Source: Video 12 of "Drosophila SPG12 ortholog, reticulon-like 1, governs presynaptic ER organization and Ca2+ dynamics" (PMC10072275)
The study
The authors remove Rtnl1, a protein that shapes tubular ER, from Drosophila and study ER organization and calcium in presynaptic terminals of third-instar larvae. Calcium sensors are placed in different compartments and the cut motor nerve is stimulated electrically.

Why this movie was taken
It is the wild-type example for the mitochondrial calcium recordings, to be compared with an Rtnl1 mutant. It shows Type Ib boutons (swellings of one class of motor nerve terminal) in a dissected larva, in saline with 1 mM calcium; the paper's recordings were made on muscle 1. Green is CEPIA3mt, a calcium sensor in mitochondria, brighter when calcium rises. Magenta is tdTom::Sec61β, an ER membrane marker. Both are expressed in the Type Ib motor neuron. The nerve is stimulated at 40 Hz; "STIM" appears during stimulation. Widefield, single panel, 10 frames per second, about 50 s; clock in seconds. Scale bar 10 µm.

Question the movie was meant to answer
Does the mitochondrial calcium signal in normal terminals change with nerve stimulation, and if so, when, where and for how long?

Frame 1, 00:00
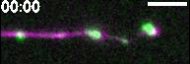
The motor terminal is at rest: its nerve has been cut from the central nervous system and no stimulus is marked, so it should be firing little or not at all. Its ER, marked by tdTom::Sec61β, runs as a continuous strand along the neurite, thins distally and reappears beside the mitochondria of the outermost bouton; the link between is too faint to follow here. The mitochondria, reported by CEPIA3mt, are clustered: two large groups fill much of the two distal swellings, with smaller ones along the strand and in the thin stretch between boutons. At this resolution each patch is probably several mitochondria, and overlap with ER does not prove contact.

In such terminals, action potentials open voltage-gated calcium channels, and calcium entry triggers transmitter release. Mitochondria are known to take up some of that calcium through the uniporter, driven by their membrane potential, which buffers the cytosol and can stimulate ATP production, then release it more slowly by exchange. The 40 Hz train will test whether this happens here, and whether all clusters respond alike.

The sensor already glows, but one frame cannot separate resting matrix calcium from sensor amount and mitochondrial mass, so brighter clusters need not hold more calcium. This is the baseline.

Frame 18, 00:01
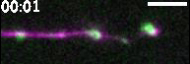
The terminal is still at rest, with no stimulus marked and no mitochondrial cluster brightening or moving, so nothing here suggests calcium uptake. CEPIA3mt instead dims by roughly a fifth to a third in every cluster, from the proximal one to the outermost bouton. Nearly all of that loss falls in the first second, and the signal is already levelling off. The ER strand marked by tdTom::Sec61β keeps its shape and loses only a few per cent.

A fall shared by clusters in separate swellings, steep as illumination starts and then flattening, is most simply explained by light-driven dimming of the sensor. The levelling suggests a partial switch of the chromophore rather than steady bleaching, and mitochondria in the same study's mutant recording begin with a similar fall. Mitochondria losing matrix calcium through exchangers after earlier activity could look similar, but would hardly be timed to the start of each recording.

The first second is therefore not a resting calcium level. Any calcium rise during the train should be judged against the flatter signal that is now being reached.

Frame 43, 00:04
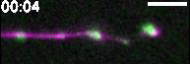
The terminal is still at rest: no stimulus is marked, and no mitochondrial cluster shows a sustained CEPIA3mt rise, so there is no sign of matrix calcium uptake in either distal swelling, in the small proximal cluster or in the thin stretch between boutons. The steep early dimming has died away, with only a few per cent lost over these two and a half seconds. That fits a light-driven loss that is fastest at first, although it does not rule out a small calcium change.

The mitochondria keep their places along the neurite, with no cluster travelling or splitting. The whole terminal jitters together by less than about 0.2 µm from frame to frame, ER strand and mitochondria alike. This is probably the underlying muscle moving or the preparation vibrating, not organelle transport, and the accompanying blur could alter apparent brightness in single frames without any change in calcium.

These few quiet seconds make spontaneous, large mitochondrial calcium transients unlikely to be frequent here, so a shared rise during the train would stand out.

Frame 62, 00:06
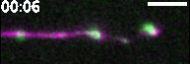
The terminal remains at rest, with no stimulus marked, and its mitochondria hold a steady CEPIA3mt signal. The clusters in both distal swellings, the small proximal one and the one in the thin stretch between boutons vary only by the flicker between neighbouring frames. The earlier dimming has not visibly resumed, so the baseline now looks nearly flat.

A flat signal fits a matrix where the little calcium entering is balanced by extrusion. In other cells, MICU proteins keep the uniporter mostly closed while cytosolic calcium is low, so resting mitochondria take up little; that probably applies here, though the movie does not test it. The sensor could also miss small changes, because CEPIA3mt has fairly low calcium affinity.

The ER strand and the mitochondria keep their arrangement, with no cluster moving along the neurite, so later brightening in place would be hard to attribute to arriving mitochondria.

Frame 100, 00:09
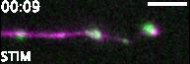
The motor terminal passes from rest to driven activity: the stimulus mark has just appeared, so the train is no more than about 0.1 s old, and the mitochondria show no calcium rise yet. CEPIA3mt stays within its earlier flicker in both distal swellings and in the small proximal cluster. The cluster in the thin stretch between boutons looks slightly more distinct, but one frame of so small a change is not yet a response.

At 40 Hz an action potential should arrive every 25 ms, so about four at most can have reached the boutons. Cytosolic calcium has probably only begun to climb, though nothing here reports it. In flies, as in mammals, MICU1 acts as gatekeeper of the uniporter (PMC6506686), which should then open well only once cytosolic calcium is high enough. Matrix buffering would also blunt the early rise, so a short lag is plausible.

The seconds before the train stayed flat, giving a stable reference in every cluster.

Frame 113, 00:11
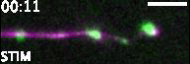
The mitochondria have now begun taking up calcium. CEPIA3mt stays at baseline for about 1.1 s of the train, then climbs steeply within two to three tenths of a second in every cluster: by the end of the interval it stands roughly 30% above baseline in both distal swellings and the small proximal cluster, and at least as much above it in the cluster between boutons. The ER strand marked by tdTom::Sec61β does not brighten with them and no cluster has moved, which argues against focus or arriving mitochondria.

The delay spans about 40 to 45 stimuli. Cytosolic calcium, known to climb over the first second or two of such trains (PMC7438849), probably rises until it relieves MICU gating of the uniporter, and the membrane potential then drives calcium into the matrix. Matrix buffering and the sensor's low affinity could also hide earlier, slower uptake, and matrix pH changes could affect the fluorescence. In mouse motor terminals, mitochondria reach half their response after only 13 to 19 action potentials (PMC9133601), so the lag is long by comparison. Onsets within about 0.1 to 0.2 s of each other along the terminal suggest that each cluster meets calcium entering locally, rather than a slow wave spreading from one end.

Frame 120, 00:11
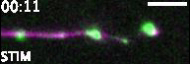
The mitochondria finish a rapid calcium load and then hold it: CEPIA3mt reaches almost its full height within about 0.3 s, then stays level for the last half second although the nerve is still driven. The small proximal cluster climbs to about 70% above its resting level, and smaller mitochondria along the ER strand rise by a similar amount. The cluster between boutons gains about as much or slightly more, so it clearly responds too. Both distal swellings brighten by roughly half, an underestimate because their centres reach the display ceiling. The tdTom::Sec61β strand stays about as bright and in place, so focus or movement is an unlikely cause.

Uptake first outpaces extrusion, and the two then appear to balance. In mouse motor terminals a similar plateau appears within the first second of fast firing and is put down to matrix buffering, including reversible calcium-phosphate complexes, together with efflux (PMC9133601). That may hold here, although a sensor nearing its maximum could also flatten the signal. Mitochondria that share ER contacts could receive ER calcium too, but overlap here cannot show that.

The large clusters seem to widen only because their dim edges brighten, not because the mitochondria swell.

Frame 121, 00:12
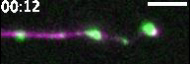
The nerve train has now ended after about 2 s, roughly 80 stimuli, as the stimulus mark is gone, but the mitochondria still hold the calcium they took up. CEPIA3mt remains at its plateau in both distal swellings, in the small proximal cluster and in the cluster between boutons, with no fall yet. The ER strand marked by tdTom::Sec61β is essentially unchanged.

In similar larval terminals, cytosolic calcium decays back to rest over several seconds once firing stops (PMC7438849), probably through plasma-membrane extrusion and SERCA pumping into the ER. As it drops, MICU gating should close the uniporter, leaving matrix calcium to leave by slower exchangers. One frame after the train, cytosolic calcium is probably still high enough to sustain some uptake, so a steady signal is expected whichever way the balance is about to tip. No cytosolic sensor is present to show this.

Too little time has passed to measure recovery. Uptake became visible only about halfway through the train, so the mitochondria responded to the second half of the firing.

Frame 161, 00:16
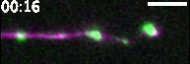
The mitochondria keep most of their calcium load for four seconds after the train, but a small early part of the signal is lost everywhere at once. CEPIA3mt falls by roughly a fifth of its rise in the small proximal cluster, in both distal swellings and in the cluster between boutons, mostly in the first two to three seconds, then flattens well above its resting level.

This early step comes as cytosolic calcium should be clearing; in the same study's wild-type cytosolic recording, after a 30 Hz train, it takes about 2 s to halve. Uptake would then stop and exchangers would shed some free matrix calcium, before buffers such as phosphate complexes hold the rest nearly steady. Light-driven dimming of newly calcium-bound sensor could add to the fall, as it probably did when illumination began, so the step need not all be calcium. The retained load could keep calcium-sensitive dehydrogenases active while the terminal restores its ion gradients and recycles vesicles, though ATP is not measured here.

The ER strand shows no matching loss and, like the mitochondria, keeps its arrangement apart from a slight shared shift.

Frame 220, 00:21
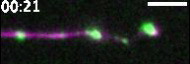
The mitochondria settle into a long plateau, still holding most of the calcium signal nine to ten seconds after the train. CEPIA3mt stays about 55% above rest in the small proximal cluster, about 60% above it in the cluster between boutons, and clearly raised in both distal swellings. The quick partial fall that followed the train has almost stopped; only the inner distal swelling still declines measurably, by less than 1% of its resting signal per second.

A matrix that loses free calcium so slowly is probably being resupplied by its own buffers as exchangers export calcium, so that the sensor sees a nearly constant level while the total store shrinks. A new balance between entry and exit would look the same. Light-driven dimming cannot be doing much here, since the signal hardly moves under constant illumination, and the tdTom::Sec61β signal is also almost steady. The centres of the large clusters remain at the display ceiling, but their unclipped rims hold as well.

No renewed rise appears, consistent with uptake having depended on firing.

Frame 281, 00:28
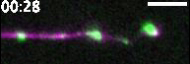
The mitochondria keep their calcium signal almost unchanged for another six seconds, to about 16 seconds after the train. CEPIA3mt stays about 55% above rest in the small proximal cluster and level in the outermost bouton and the cluster between boutons, with at most a very slow decline in the inner distal swelling. In the last frame the two large clusters look dimmer at their edges, but the tdTom::Sec61β signal beside the outermost mitochondria weakens with them and the whole terminal is displaced by about a fifth of a micrometre, so movement blur explains this better than unloading.

So flat a signal fits exchangers draining a matrix whose buffers keep releasing calcium. Retention far longer than the roughly 2 s of firing would let mitochondria carry a memory of recent activity, possibly sustaining ATP production, though neither metabolism nor cytosolic calcium is measured. In mouse motor terminals the mitochondrial signal takes about 18 s to halve after stimulation (PMC9133601), so persistence on this scale is not unusual.

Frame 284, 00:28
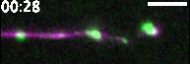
The mitochondria do not visibly change their calcium load over these 0.3 seconds. CEPIA3mt stays strong in both distal swellings and in the small proximal cluster, and the cluster between boutons stays within its flicker. Slow exchangers would be expected to remove too little calcium in so short a time to see, so this neither supports nor excludes gradual unloading.

The edge dimming seen just before in the two large clusters has gone as the terminal settles back, and the ER marker beside the outermost mitochondria recovers with it. That confirms brief movement blur rather than calcium loss there. The whole terminal, ER strand and mitochondria together, moves by a fraction of a micrometre, probably from movement of the underlying muscle or drift of the preparation rather than organelle transport.

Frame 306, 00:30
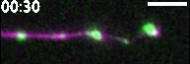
The mitochondria show no clear further change in calcium load over these 1.6 seconds, about 18 seconds after the train. CEPIA3mt stays strong in both distal swellings and in the small proximal cluster, varying only by flicker. The cluster between boutons looks slightly weaker in the last frame, but its signal comes and goes by about as much throughout, so this is not evidence that it unloads first.

If calcium is leaving, exchangers are draining it too slowly to see on this timescale, probably because matrix buffers keep resupplying the free calcium that the sensor reports. No cluster brightens again, so nothing suggests renewed uptake without firing.

The ER strand and mitochondria again shift slightly together, which fits tissue movement rather than transport. With the large clusters near the display ceiling, the small proximal cluster remains the more useful guide to recovery.

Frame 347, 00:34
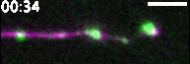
The mitochondria still seem to retain much of their calcium about 22 seconds after the train, with at most a slight loss. CEPIA3mt stays strong in both distal swellings. The small proximal cluster holds its signal at first and looks a little weaker by the end, but the whole terminal shifts slightly then, so focus could account for it. The cluster between boutons stays visible, which supports reading its last dip as flicker.

If the proximal dimming is real and lasts, it would fit slow calcium extrusion through exchangers, eased only gradually as matrix buffers give up their store. Bleaching could also contribute, although the tdTom::Sec61β strand shows no matching clear loss; the two fluorophores need not bleach equally, so this is weak evidence.

The ER strand and mitochondria keep their relative positions, so no cluster has left its bouton and carried signal away.

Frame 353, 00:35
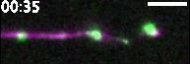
The mitochondria do not visibly change their calcium load over these 0.6 seconds, nearly 23 seconds after the train. CEPIA3mt stays strong in both distal swellings. The small proximal cluster, which had looked a little weaker, does not dim further and varies only by flicker, so that drop is still not secure evidence of recovery. The cluster between boutons looks sharper at the end, but no brighter than it has been at other moments, and a slight shared shift of ER strand and mitochondria makes a focus change the likelier cause than new calcium uptake.

With the nerve silent, the uniporter is probably mostly closed, leaving slow exchangers to drain a buffered matrix. Such a short interval cannot show whether they are doing so; a decline would have to persist across several seconds, best judged in the proximal cluster.

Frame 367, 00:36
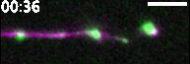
The mitochondria show no visible change in calcium load over these 1.5 seconds, about 24 seconds after the train. CEPIA3mt stays strong in both distal swellings, and the small proximal cluster varies only by flicker with no downward trend, so its earlier weakening still cannot be counted as recovery. The cluster between boutons loses the sharpness it had briefly gained without clearly dimming, which supports the earlier reading of focus or slight movement rather than a pulse of uptake.

Any calcium now leaving through exchangers is doing so too slowly to see here, probably because matrix buffers resupply the free calcium. A matrix that has settled at a new, higher balance between entry and exit would look the same over so short a time.

The ER strand and mitochondria shift slightly together and keep their relative positions, which again fits tissue movement or drift rather than transport.

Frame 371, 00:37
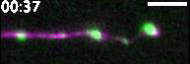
The mitochondria show no visible change in calcium load over these 0.4 seconds, nearly 25 seconds after the train. CEPIA3mt stays strong in both distal swellings and, within flicker, in the small proximal cluster. The cluster between boutons looks fainter and less compact in the last frame only. The whole terminal shifts slightly at that moment, ER strand and mitochondria together, so a focus change or tissue movement explains this better than sudden calcium release from one cluster.

An abrupt loss would also be unexpected if slow exchangers are draining a buffered matrix. Opening of the permeability transition pore can empty mitochondria quickly in other cells, but one dim frame in a cluster this faint gives no reason to invoke it. The interval is too short to show gradual unloading, so how long the load lasts remains open.

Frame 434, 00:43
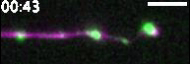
The mitochondria still hold much of their calcium about 31 seconds after the train, but those in the proximal part of the terminal are beginning to lose it. Over these six seconds CEPIA3mt eases down by several per cent of its resting level in the small proximal cluster and the inner distal swelling, and a little more in the faint mitochondria along the ER strand between them. The outermost bouton stays level and the cluster between boutons shows no secure change. The loss is small against the frame-to-frame flicker, so it shows in averages rather than between any two frames.

Retention about fifteen times longer than the firing fits slow exchangers working against a large buffered store. Bleaching would work against the signal, so it cannot explain the persistence, and it should not spare the outermost bouton if it caused the decline. Matrix pH changes could still alter CEPIA3mt brightness. The clipped centre of the outermost cluster could hide some loss, but its unclipped rim is steady as well.

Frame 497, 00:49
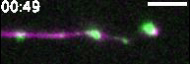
The mitochondria of the proximal part of the terminal are now clearly unloading, while those at the far end are not. Over these six seconds CEPIA3mt falls steadily in the small proximal cluster, from about 45% to about 27% above rest, and the faint mitochondria along the ER strand fall in parallel. The inner distal swelling declines only slightly, the cluster between boutons shows no secure change, and the outermost bouton stays level, unclipped rim included. The tdTom::Sec61β strand beside the proximal cluster keeps its width and brightness, so a focus change is unlikely, and bleaching should have dimmed all clusters alike.

Slow extrusion through exchangers fits, with the fall perhaps steepening as matrix buffers empty and stop resupplying free calcium. Why proximal mitochondria go first is open: they may have taken up a smaller total load, sit where cytosolic calcium clears sooner, or extrude faster.

Over the whole movie, mitochondrial calcium responds to firing in every cluster, including the one between boutons. The rise comes about 1.1 s into the 2 s train, is nearly complete within a few tenths of a second, loses about a fifth soon after firing stops, then lasts for tens of seconds. By now the proximal cluster has lost more than half of its rise, and no cluster has returned to rest. One terminal cannot show how typical this is.

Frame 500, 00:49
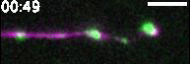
The mitochondria do not visibly change their calcium load over these last 0.3 seconds, about 37 seconds after the train. CEPIA3mt stays strong in both distal swellings, and the small proximal cluster varies only by flicker around its lowered level, roughly a quarter above rest. So short an interval adds nothing to the slow decline already under way there.

The thin stretch between boutons looks a little more broken up, but its faint signals come and go from frame to frame, so this is neither calcium release nor a break in the ER.

The terminal therefore ends the movie with its nerve silent and its mitochondria in different states: the proximal ones have given up more than half of the signal they gained, while the outermost and the between-bouton ones retain most of theirs. That fits slow extrusion from a buffered matrix, running on a different schedule from one part of the terminal to the next. How long full recovery takes in any of them stays unanswered.

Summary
Firing in this motor terminal should let calcium in through voltage-gated channels. Mitochondria probably take some up through the uniporter, driven by their membrane potential, then release it through slower exchangers. At rest, CEPIA3mt dimmed by roughly a fifth to a third, almost all within the first second and probably because of the light, then stayed nearly flat until the 40 Hz train began at about 00:09. The train lasted about 2 s, roughly 80 stimuli. About 1.1 s into it, at 00:11, CEPIA3mt rose nearly together in every cluster, including the one between boutons, and reached a plateau within about half a second while firing continued. The tdTom::Sec61β strand did not brighten, which argues against focus. After the train ended near 00:12, all clusters lost about a fifth of their rise over a few seconds, then held the rest for some 25 s. From about 00:37 the signal in the proximal part of the terminal began to slip, and after 00:43 the proximal cluster and the faint mitochondria along the strand fell steadily. By 00:49 they had lost more than half of their rise, while the outermost bouton had hardly changed since the plateau.

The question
Largely answered for this terminal. Mitochondrial calcium does appear to rise with stimulation, in every visible cluster: by about 70% over rest in the proximal cluster, about 80% between boutons and at least 40 to 50% in the two distal swellings, where the display ceiling hides the true size. It begins about 1.1 s after the stimulus mark appears and is near full height by 1.6 s. It outlasts the train by more than 37 s. The proximal cluster falls to half of its rise about 34 s after the train, and no cluster returns to rest before the movie ends. The late fall is unlikely to be focus or bleaching, since the ER strand beside it keeps its width and brightness and the outermost cluster is spared. One terminal, without a cytosolic sensor or an unstimulated control, cannot establish typical size or decay time, and sensor saturation could flatten the plateau.

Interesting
1. Mitochondria brighten only after more than a second of firing, then almost completely within a few tenths of a second. In the same study's wild-type cytosolic recording, at 30 Hz, calcium rises within about 0.1 s of the mark, so the lag probably lies between cytosol and matrix. It could reflect an uptake threshold set by MICU1, a conserved gatekeeper in flies (PMC6506686), letting mitochondria ignore brief bursts. I am fairly sure of the lag, not its cause: low sensor affinity could produce it, the mutant mitochondria in the companion recording start slightly sooner, at about 0.8 s, and the mark's timing is not independently checked. Test with varied frequencies, simultaneous cytosolic imaging, a higher-affinity matrix sensor, and MICU1 or MCU loss.

2. Unloading is not uniform: proximal mitochondria lose calcium tens of seconds after firing while the outermost ones, a few tens of micrometres away, hold on. The load, the buffering or the extrusion rate may differ along the terminal. I am fairly confident of the difference in this terminal, less so that it is general. Test with longer recordings, unclipped imaging of many terminals, and exchanger inhibition or knockdown.

3. No mitochondrial cluster visibly travels or splits, before or after firing. They may be anchored where energy demand is high. Confidence is moderate, as 50 s is short and small mitochondria could escape detection. Test with photoactivated mitochondria, longer recordings, and Miro or Milton mutants.

4. In the outermost bouton, mitochondria and ER marker lie partly side by side, their centres about 0.8 µm apart, and the proximal cluster sits partly off the ER strand, whereas in the inner swelling they overlap closely. Only some mitochondria may contact ER, so ER calcium might reach them unequally. Confidence is low, because widefield blur and channel misalignment could mislead. Test with electron tomography, split-GFP contact reporters, and SERCA or IP3-receptor manipulation.

